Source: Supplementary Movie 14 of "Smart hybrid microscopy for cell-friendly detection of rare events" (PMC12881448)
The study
The authors build a microscope that watches living cells in phase-contrast, where light does little harm, and switches on fluorescence only when a neural network detects an event of interest, here a possible mitochondrial division.

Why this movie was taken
It is one of five examples recording membrane potential around detected division sites. COS-7 cells (African green monkey kidney) are stained with TMRE, a dye reporting mitochondrial membrane potential. Left: phase-contrast (gray), with the network's above-threshold event score overlaid in orange. Right: TMRE fluorescence (magenta), acquired only when triggered; the panel is black and labelled "inactive" when fluorescence is off. Widefield, 63x objective, 1 frame per second, printed clock 0 to 41 s. Scale bar 10 µm.

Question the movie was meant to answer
What does the mitochondrial membrane potential do, if anything, at and near a detected candidate division site?

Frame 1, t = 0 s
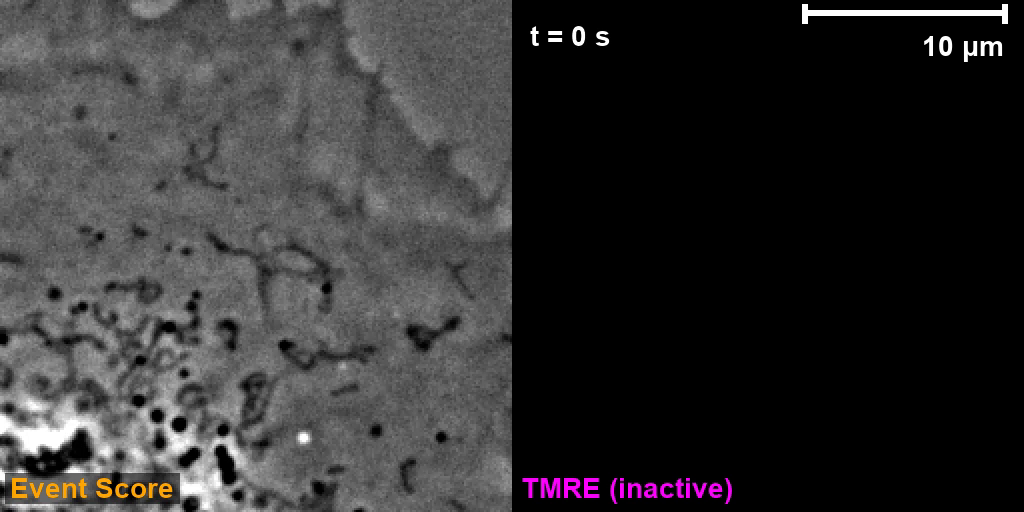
This COS-7 cell has spread so thin that its individual mitochondria stand out in phase-contrast by refractive index alone: dark threads, some branched or closed into loops, lying singly in the flat cytoplasm between the cell margin and the thick, crowded perinuclear region. The round dark bodies massed near the cell centre are probably lipid droplets or lysosomes; without a marker I can't separate them from small round mitochondria.

In mammalian cells generally, respiratory-chain proton pumping keeps the matrix electrically negative, which drives ATP synthesis and protein import. The network is remodelled by fusion and by fission, in which ER and actin help pre-constrict a tubule before Drp1 assembles around it and cuts it. TMRE, a permeant cation, accumulates in the matrix according to that voltage, so its loss from a mitochondrion would report depolarisation. The experiment asks whether potential changes at or beside a candidate division site, before or after separation.

At this moment the mitochondria include both short pieces and longer branched tubules, so the network here is neither fully fused nor wholly fragmented. No event score is overlaid, so the network has flagged no likely division. The empty TMRE panel means only that fluorescence is off; membrane potential is still unmeasured.

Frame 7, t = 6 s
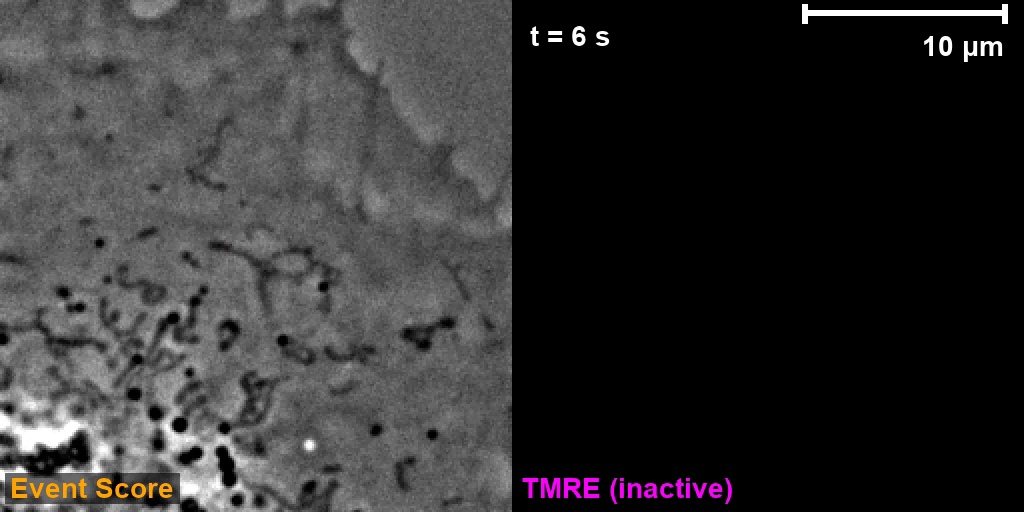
Over these six seconds the mitochondria bend, swing and shift by roughly half a micrometre while most keep their connections: the large branched mitochondrion with its closed loop stays intact, and a short one nearer the perinuclear region turns and lies more obliquely. Round bodies move over similar distances. Motors on microtubules, tugging ER contacts and cytoplasmic jostling could all contribute; the movie doesn't separate them. The cell margin barely moves, so the cell isn't visibly retracting.

One tubule deserves watching. Beside the looped, branched mitochondrion, on its perinuclear side, a thread that looked nearly continuous now has a pale gap along its length. It could be a constriction or a break, but a thin stretch leaving focus, or two mitochondria that had only lain end to end, would look the same. The network shows no event score there, so I wouldn't call it fission. TMRE remains off, leaving potential unknown at this gap as elsewhere.

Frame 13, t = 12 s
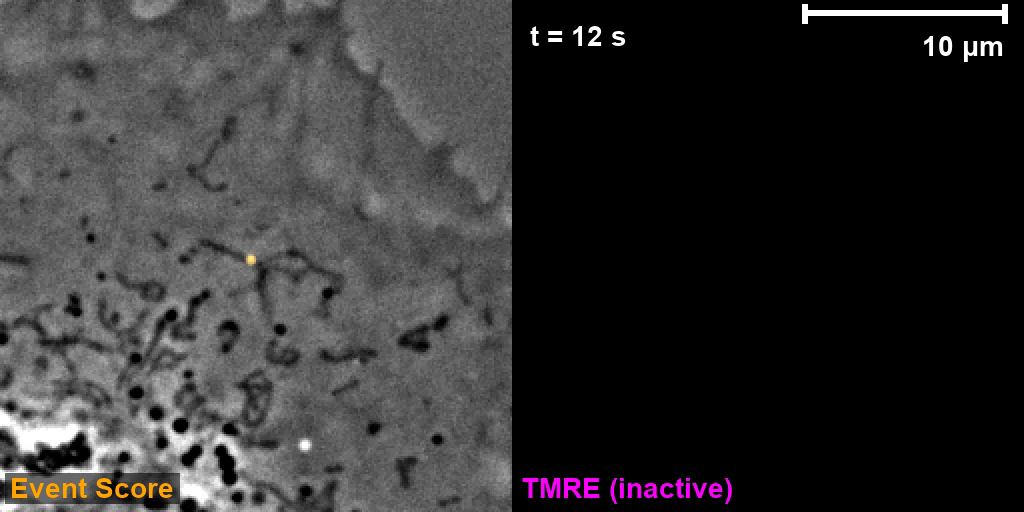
The large branched mitochondrion has become the candidate for division. Its arm opposite the loop looks thinner where it approaches the branch point, while its free end shifts outward by about half a micrometre, so the arm is probably being stretched. Motor pulling on the free end could do this, and in other cells ER and actin squeeze such sites before Drp1 cuts; neither is visible here.

The network first flags this arm at 8 s, drops the score for three seconds, then flags it more strongly at 12 s, about 0.7 µm nearer the branch point. That suggests a narrowing close to the detection threshold rather than a steadily tightening ring. I see no clear separation, though the overlay covers the key spot, and part of the arm tilting out of focus could also thin it.

The loop also flattens, and I can no longer tell whether it is closed. TMRE is still off, so the potential before this second detection goes unrecorded.

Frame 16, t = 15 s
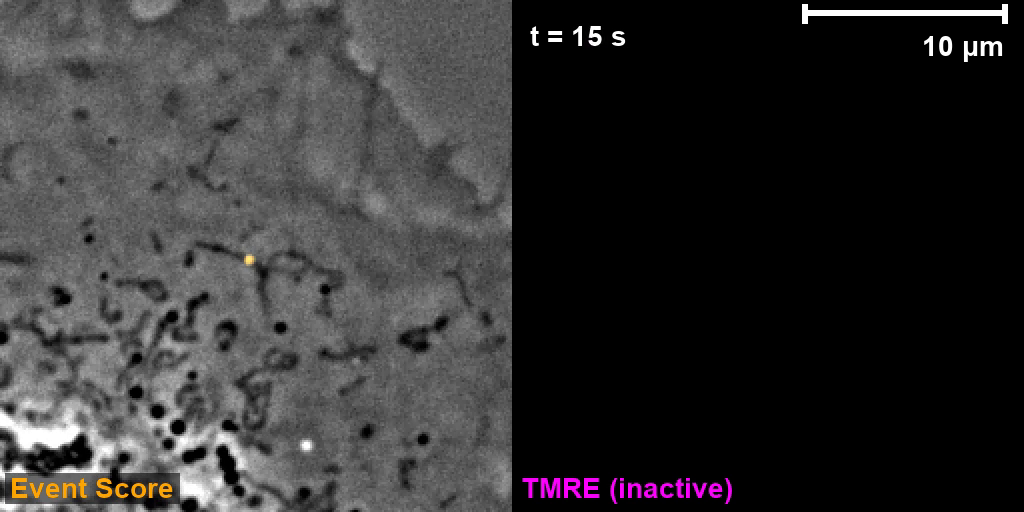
The arm of the branched mitochondrion appears to have settled into a lasting narrow state instead of dividing outright. The event score stays on it every second from 12 to 15 s and moves by only about 0.1 µm, so I'd revise my reading of a narrowing that hovers at threshold: this is now a stable candidate site. The arm's free end moves out by only a quarter of a micrometre or less and doesn't keep going, so continued stretching isn't supported. A ring holding the tubule narrow is possible, and in other cells Drp1-marked sites can persist or relax without cutting. I still can't see two separated ends.

Nearer the nucleus, a mitochondrion with a ladder-like outline extends its upper end toward a curled neighbour until they nearly touch or overlap. Phase-contrast can't show whether their membranes fuse.

TMRE remains off despite the sustained score, so triggering probably requires more than the score displayed, and potential is still unmeasured.

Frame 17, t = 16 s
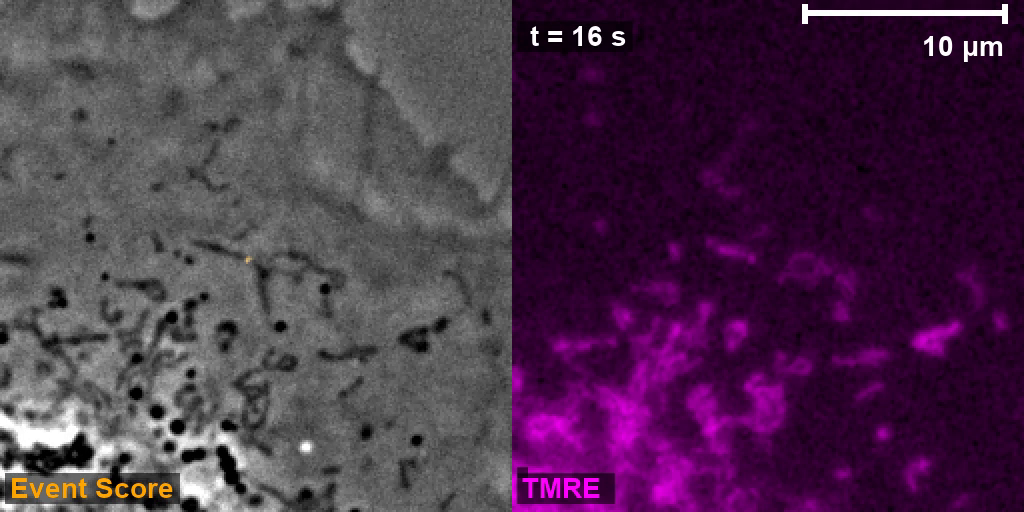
The arm facing the candidate division site is polarised: TMRE, now on, fills it up to a small bulb at its inner end, about a third of a micrometre short of the event score. Past the site the signal falls off sharply. The loop is roughly half as bright, and the stem, still dark and sharp in phase-contrast, shows almost no TMRE. The two sides may therefore already hold separate potentials. But fluorescence appears to be captured roughly half a second or more after its phase-contrast partner, so the arm could have parted, or simply pulled back, between the two exposures. The dye edge can't be used to say that the matrix split before the tubule did. With no earlier TMRE frame I can't say the stem lost potential; it may have been low beforehand.

Elsewhere most mitochondria are polarised. Crowding and cell thickness probably add to the perinuclear brightness, so it needn't mean higher voltage. Several round bodies lack TMRE, consistent with droplets or lysosomes, but at least one matches a round TMRE spot and is probably a small mitochondrion.

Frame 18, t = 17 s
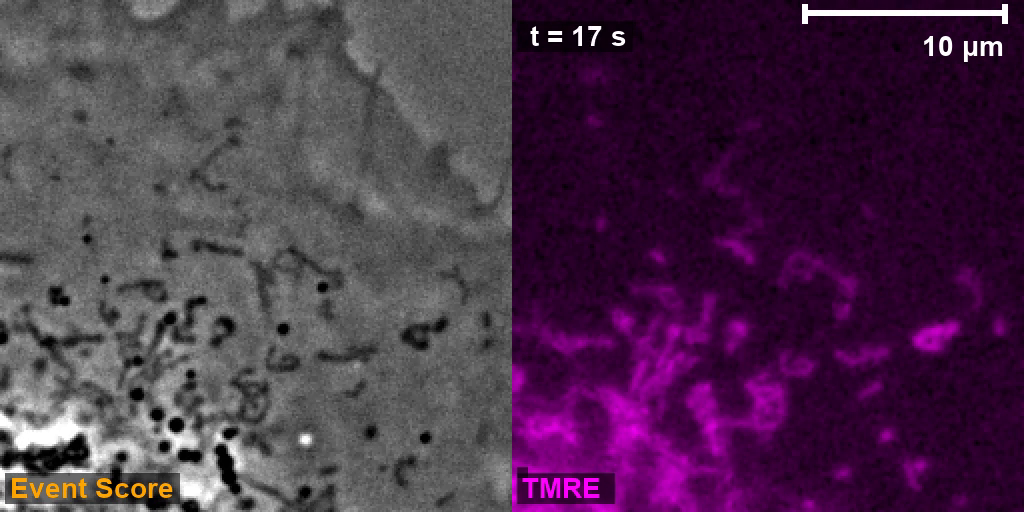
The branched mitochondrion now looks divided. With no event score covering the site, the arm and the stem end separately across a pale gap of about 0.4 µm, and the arm's inner end has swung toward the cell margin as if released. In other cells, Drp1 makes the final cut at such a constriction; Drp1 isn't visible here. The score probably vanished because there is no longer a narrowing to recognise. A very thin tether or tilt out of focus could still mimic separation, so the ends need to stay apart.

The detached arm keeps its TMRE without an obvious collapse, so its matrix was probably sealed as it parted. The stem still shows almost none, as in the first TMRE frame a second ago. Because that frame was probably exposed close to the moment of parting, it doesn't establish whether the stem was low while still joined to the arm. The stem is also fainter in phase-contrast now.

Nearer the nucleus, the ladder-like mitochondrion has withdrawn from its curled neighbour; both remain polarised, so their earlier contact was probably touching or overlap rather than lasting fusion.

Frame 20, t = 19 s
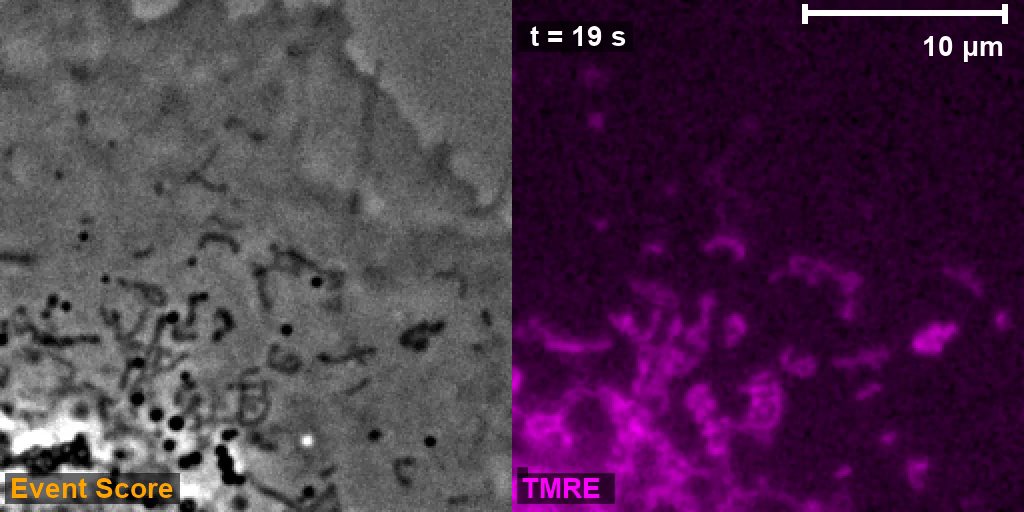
The division of the branched mitochondrion now looks secure: the arm and the stem move further apart each second, their gap widening from about half a micrometre to over 1 µm, so a lasting tether or tilt out of focus is less likely. The arm bows into an arch, as a flexible tubule might once it loses its anchorage, though motors or cytoskeletal contacts could bend it too.

The arm keeps its TMRE, so it probably resealed without leaking enough charge to depolarise. The stem remains nearly TMRE-free, and the loop, flattening into a ragged thread, keeps its dimmer signal.

The clearest potential change is elsewhere: a thin V-shaped mitochondrion nearer the cell margin still holds its TMRE at 18 s and loses about 40% or more of it by 19 s, fading toward background. Its phase-contrast outline stays just as dark and sharp, and small polarised mitochondria on either side hold their dye, so neither a focus shift nor bleaching explains this well. It looks like a spontaneous depolarisation, which individual mitochondria in many cell types undergo transiently (PMC8278022). No event score marks it, so division isn't implicated.

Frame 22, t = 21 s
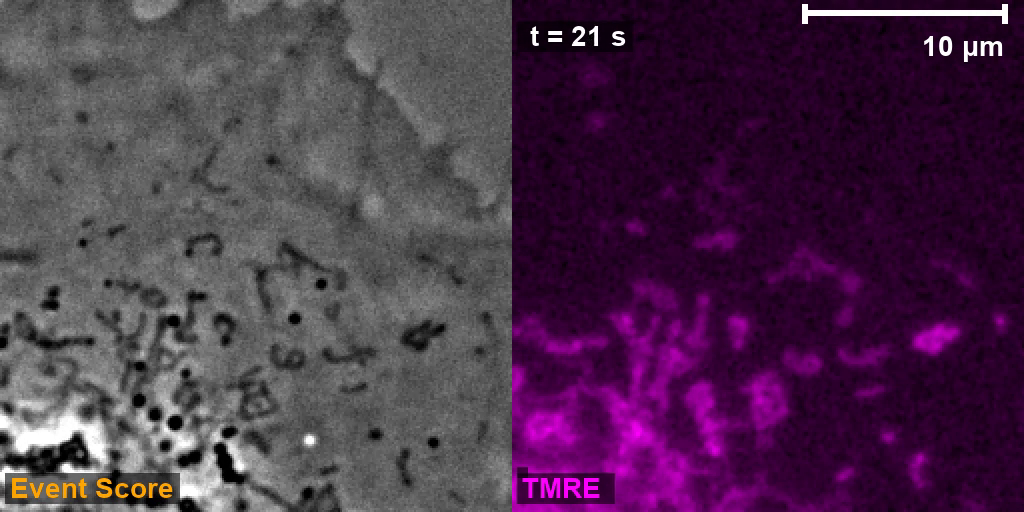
The daughter from the division, the former arm, keeps moving away from its old partner. It shifts about half a micrometre further, widening the gap to roughly 2 µm, and its arch tightens as both ends curl inward. A TMRE-free round body, probably a droplet or lysosome, comes up against the foot of the arch farther from the old partner at 20 s and stays there. The arm holds clear TMRE about four seconds after the visible split, while the stem remains nearly TMRE-free and the loop, now bent into a peak, stays dimly polarised. Division here has caused no immediate loss of potential in the arm.

Just beyond the arm, a short polarised mitochondrion moves about 0.9 µm in one second, then about 0.7 µm in the next, reorienting as it goes. Microtubule motors could account for this speed, though the tumbling suggests loose attachment or jostling.

The thin V-shaped mitochondrion stays dim at 20 s and regains part of its TMRE at 21 s, with its phase-contrast outline unchanged throughout. That supports a transient depolarisation lasting about two seconds, in a mitochondrion that was not dividing.

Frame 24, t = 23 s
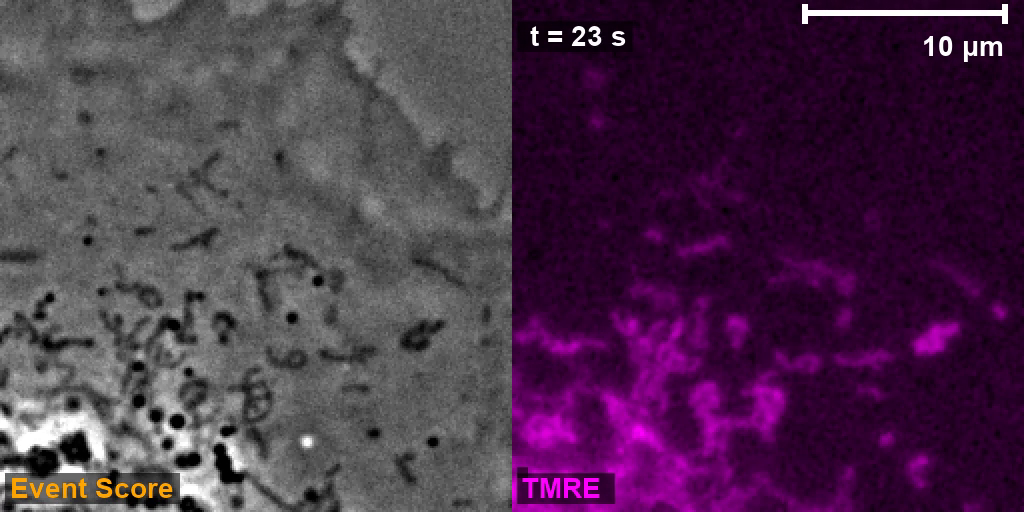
The detached arm springs open: most of its arch unfolds within one second, and by 23 s it is a nearly straight, oblique tubule. The round body that met its foot now lies against the half facing the old partner and makes that end look thick or forked. The quick unfolding means severing alone needn't keep the arm curled; a pull on one end, perhaps by a motor, or rotation of a bent tubule through the thin cytoplasm would explain it. Its TMRE lengthens with it and stays clear about six seconds after the visible split. The gap to its former partner stays at 2 µm or a little more. The stem remains almost TMRE-free and the loop dimly polarised.

The short mitochondrion beyond the arm travels about 1.4 µm back toward it, leaving roughly 1 µm between them. Both remain separate, with no sign of fusion.

The V-shaped mitochondrion keeps its faint TMRE. A second thin thread moves in from the perinuclear side and lies against it, so the pair look like crossed threads. Its phase-contrast outline was equally clear while it was dim, so recovery from a brief depolarisation still explains it better than focus.

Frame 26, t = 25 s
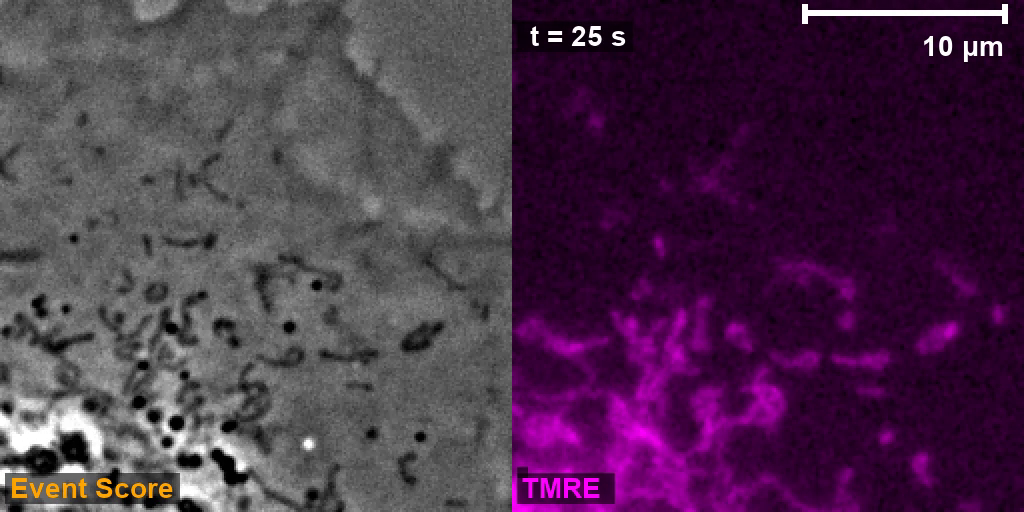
The daughter released by the division abruptly depolarises, about eight seconds after the visible split. At 24 s TMRE still fills the former arm along its length, and the short polarised mitochondrion comes so close to the arm's outer end that their signals almost merge. One second later the arm's signal is near background, though the tubule stays dark and sharp in phase-contrast. The short mitochondrion turns away and keeps its dye, so the two did not share a lasting potential. Such speed suggests a sudden inner-membrane leak, perhaps a permeability-transition opening; the mechanism is a guess.

The arm is not alone. Across the cell, a compact, brightly polarised mitochondrion that took no part in the division loses about 40% of the TMRE in its main lobe by 25 s, while its side lobe stays bright and its outline is unchanged. Other mitochondria hold steady, so a focus shift or bleaching explains this poorly. A shared trigger acting on susceptible mitochondria, such as illumination or a calcium rise, is therefore as plausible as a delayed effect of division.

Nearer the nucleus, a tailed ring comes apart at 24 s: its tail swings outward, then curls up, leaving the ring alone. With no event score, this could be unflagged division or two overlapping mitochondria parting. The ring's TMRE also falls by about a third to a half at 25 s.

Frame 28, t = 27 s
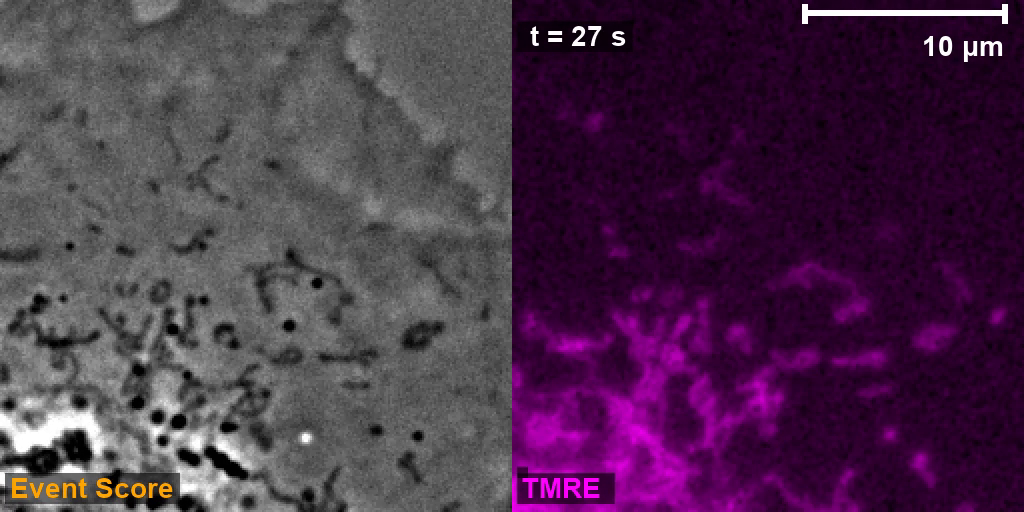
The detached arm begins to recover its potential. At 26 s it is still almost TMRE-free, but at 27 s dye reappears along the tubule at roughly half its former strength, matching its shape in phase-contrast. Its depolarisation was therefore probably transient: a brief inner-membrane leak that closed, letting proton pumping rebuild the voltage and draw TMRE back from the cytosol. Recovery rests on one frame so far and needs to persist. The stem offers a contrast: it remains nearly TMRE-free, while the loop stays dimly polarised.

The compact mitochondrion across the cell completes its own depolarisation. At 26 s its side lobe drops too, about a second after the main lobe, and at 27 s both stay near half their earlier TMRE with the outline unchanged. The stepwise loss suggests lobes that are only partly coupled electrically. Rods and spots beside it keep their dye. The small ring near the nucleus also stays dim, so three mitochondria are low at the same time, only one of them a product of the flagged division.

The arm also bends into a shallow S, with an upturned tip beside the round body. The short mitochondrion moves away at about 1 µm per second, turning as it goes and keeping TMRE, so contact with the arm doesn't explain the recovery. Its TMRE image runs ahead of its phase-contrast image, probably because fluorescence is captured slightly later.

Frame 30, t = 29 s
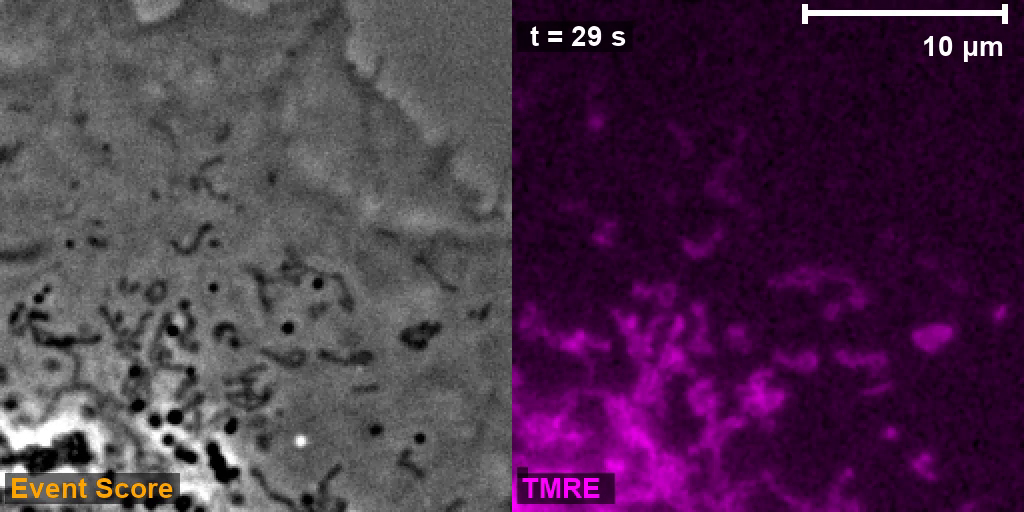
The detached arm is repolarising: its TMRE return, first seen at 27 s, strengthens at 28 s and is clear along the curved tubule by 29 s. Several thin threads toward the cell margin, and the former partner's loop, don't brighten in step, so a field-wide focus shift is a poor explanation. The arm's loss was therefore a transient depolarisation lasting only a few seconds. A brief inner-membrane leak that resealed, followed by renewed net proton pumping, would fit; neither is visible here. The stem stays almost TMRE-free, so the two division products still differ.

Across the cell, the compact mitochondrion is repolarising too. Its TMRE climbs at 28 and 29 s in both lobes, from about half to about three quarters of its earlier level, and the small ring near the nucleus brightens back over the same seconds. Three mitochondria that dimmed together recover together. In myotubes loaded with a related dye, illumination alone sets off reversible flickering of this kind in local groups of mitochondria (PMC4244163), so light is a candidate for the shared trigger, as is calcium; this movie can't separate them.

The arm bends from a shallow S into a tick shape and parts from the nearby round body, which is probably a neighbouring organelle. The short polarised mitochondrion travels roughly another 1.4 µm away.

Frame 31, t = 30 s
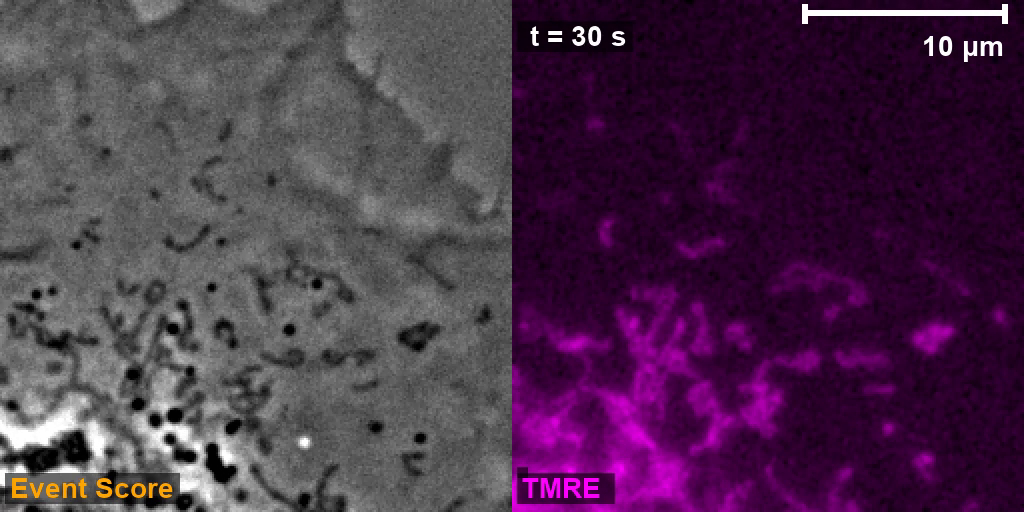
The detached arm stays repolarised as it opens from a tick into a flatter curve: TMRE still fills the tubule about five seconds after its sudden loss, supporting a transient depolarisation. Its level is now close to what it was before the dip. The stem stays nearly TMRE-free, while the loop's dim signal resolves into a peaked thread.

The compact mitochondrion across the cell keeps recovering: its TMRE rises again within the second, reaching most of its earlier level, while its phase-contrast outline stays a small loop with a side lobe. Dye returning to an unchanged outline favours renewed voltage over packing.

The short polarised mitochondrion almost stops after its run and turns into an upright crescent, perhaps because its motors let go or it met an obstacle.

The ladder-like mitochondrion now seems linked to its neighbour by a polarised thread. With no earlier sharp view, overlap is as likely as contact, and fusion can't be inferred.

